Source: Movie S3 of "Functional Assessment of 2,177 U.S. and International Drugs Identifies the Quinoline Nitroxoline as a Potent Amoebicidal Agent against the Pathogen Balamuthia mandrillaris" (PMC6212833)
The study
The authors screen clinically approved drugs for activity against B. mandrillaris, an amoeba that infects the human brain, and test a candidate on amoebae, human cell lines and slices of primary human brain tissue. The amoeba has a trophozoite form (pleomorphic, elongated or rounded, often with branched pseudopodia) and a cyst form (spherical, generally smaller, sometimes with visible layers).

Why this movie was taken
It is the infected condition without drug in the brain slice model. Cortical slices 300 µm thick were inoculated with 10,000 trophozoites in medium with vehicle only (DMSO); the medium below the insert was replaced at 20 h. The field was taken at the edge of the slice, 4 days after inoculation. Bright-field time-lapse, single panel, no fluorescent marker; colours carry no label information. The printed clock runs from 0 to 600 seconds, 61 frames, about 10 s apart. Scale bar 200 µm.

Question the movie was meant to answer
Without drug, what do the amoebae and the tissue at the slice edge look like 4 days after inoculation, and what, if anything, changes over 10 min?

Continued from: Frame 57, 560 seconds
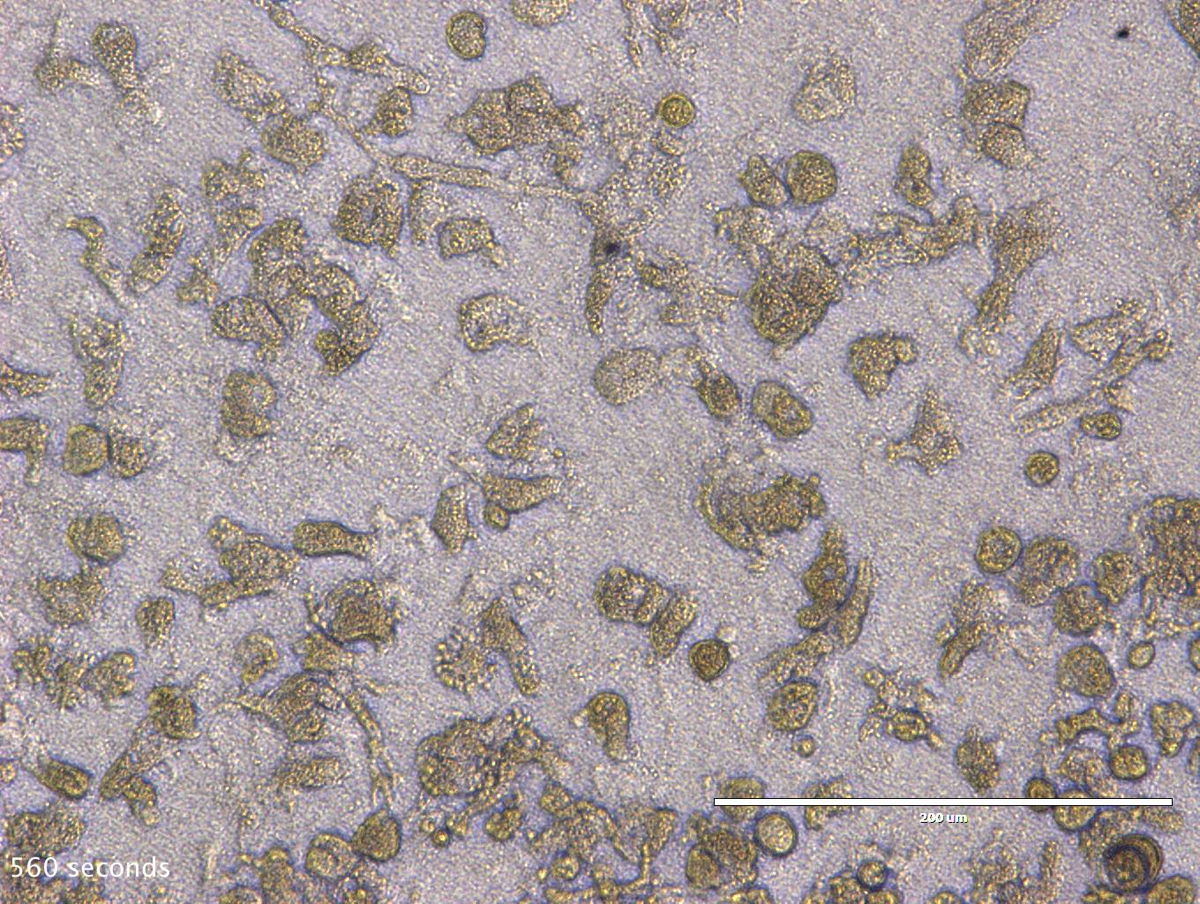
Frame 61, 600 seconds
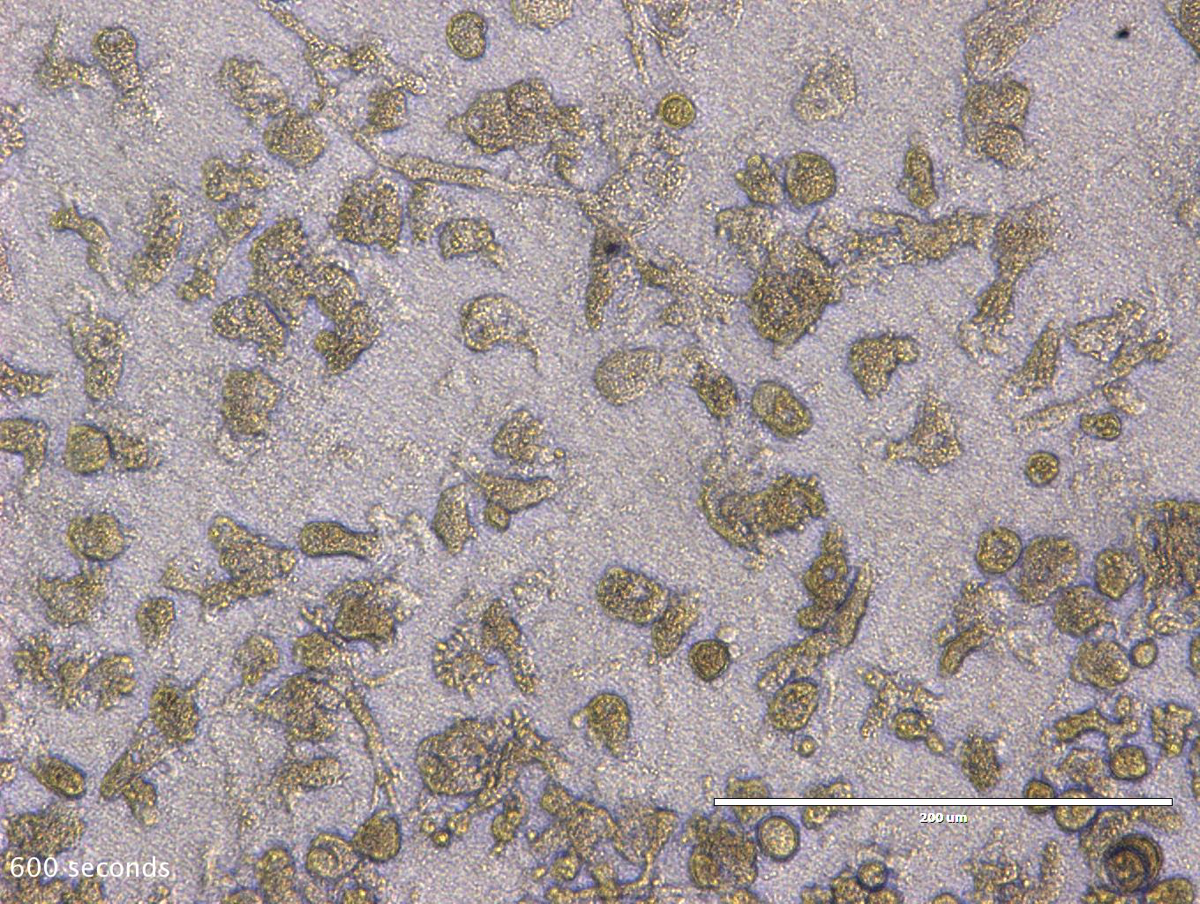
The trophozoites end the ten minutes still alternating between contraction and spreading. Near the lower right, the amoeba that has been crawling across the open space first narrows and becomes angular, then pushes out a pale, granule-poor margin toward the small ringed body that the forked process had released, and its granules fill that margin until it is broad and flat. This order fits an actin-rich lamella advancing first, with cytoplasm flowing in behind. The cell comes up against the ringed body, but nothing shows it being engulfed.

The recently re-spread cell in the clearing draws one side into a slender tail, while a hooked amoeba lower down pulls in its tail and becomes compact. Left of centre, a frayed process resolves into a straighter, thinner one ending near a rounded cell, probably under tension.

Across the movie, untreated amoebae remain dense and motile, with stable ringed spheres that may be cysts. Most shift by less than a body length, but not all: the cell now at the ringed body has come nearly 60 µm, about 6 µm per minute, and the finger-shaped cell in the close-up has crept roughly 30 µm toward its neighbour. No intact tissue sheet is recognisable, but its loss, and any feeding or division, happened outside this record if at all.

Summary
Untreated *Balamuthia* trophozoites form a dense, living population at the slice edge, and cells repeatedly convert between spread, branched and compact shapes. From 0 to 240 seconds, they withdraw processes, break contacts and extend new ones; the long-necked cell in the close-up lets go at about 90–100 seconds and then loses most of its tail. By 320 seconds, the cell just right of the large sphere has rounded up, and by 400 seconds it is angular again. Its left-hand neighbour rounds by 480 seconds and regains corners by 560 seconds. Rounding in these cells is therefore reversible, not completed encystment. Between 320 and 600 seconds, granular cytoplasm redistributes along a long strand in the upper field. Near the lower right, a forked process that almost encircled a ringed body opens and releases it by about 370 seconds; another amoeba crawls nearly 60 µm across open ground and reaches the same body by 600 seconds. Actin-driven protrusion, actomyosin contraction and changing adhesion probably underlie these movements, as in other amoebae, but none is labelled. Most cells shift by less than a body length, while several ringed spheres remain unchanged.

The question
The movie answers the amoeba half clearly: without drug, amoebae are abundant, mostly trophozoite in form and active on day 4, with a minority of cyst-like spheres. Over 10 min there is continual shape change and contact turnover, a few cells crawl one to two body lengths, and the area covered by cells stays close to 30% of the field. For the tissue, no intact sheet is recognisable in any frame. The study's companion films make destruction the likelier reading than amoebae having merely spread past the margin: an uninfected slice keeps a dense sheet with a sharp, nearly motionless edge at day 4, a drug-treated infected slice also keeps its tissue, and a second untreated infected field has no edge either. This field was not followed from an earlier time, so how and when its tissue went is not shown. No engulfment, lysis, division or completed encystment is established here.

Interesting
1. Rounding reverses within roughly one to two minutes. Single images could therefore overcount cysts. I am confident of the reversal, less so of its cause. Calcofluor white, if it labels this cyst wall, combined with time-lapse would separate rounded trophozoites from cysts; myosin or Rho-kinase inhibitors would test contractility.

2. An amoeba holds a ringed body of about 10 µm in a fork for minutes and then lets it go whole. The release is clear; the body's identity is not. It is close in size to rounded host cells at the uninfected edge, and it seems to deform, so a host cell or remnant is more likely than a cyst. Host-cell and viability dyes would show whether amoebae test and reject dead cells.

3. A crown of radiating projections persists on one amoeba, fine at 0 seconds and blunter by 320 seconds, while neighbours are remodelled. It could be a sensing or attachment state, or retraction fibres left by a shrinking cell; its function is a guess. Live actin labelling and substrate-adhesion imaging would help.

4. The long upper strand straightens and its granular content shifts, most clearly from 320 to 600 seconds. It may be one stretched amoeba, several joined cells, or amoebae using a host fibre as a track. I am unsure which. Membrane and nuclear dyes, with neuronal, glial and vascular markers, would identify it.

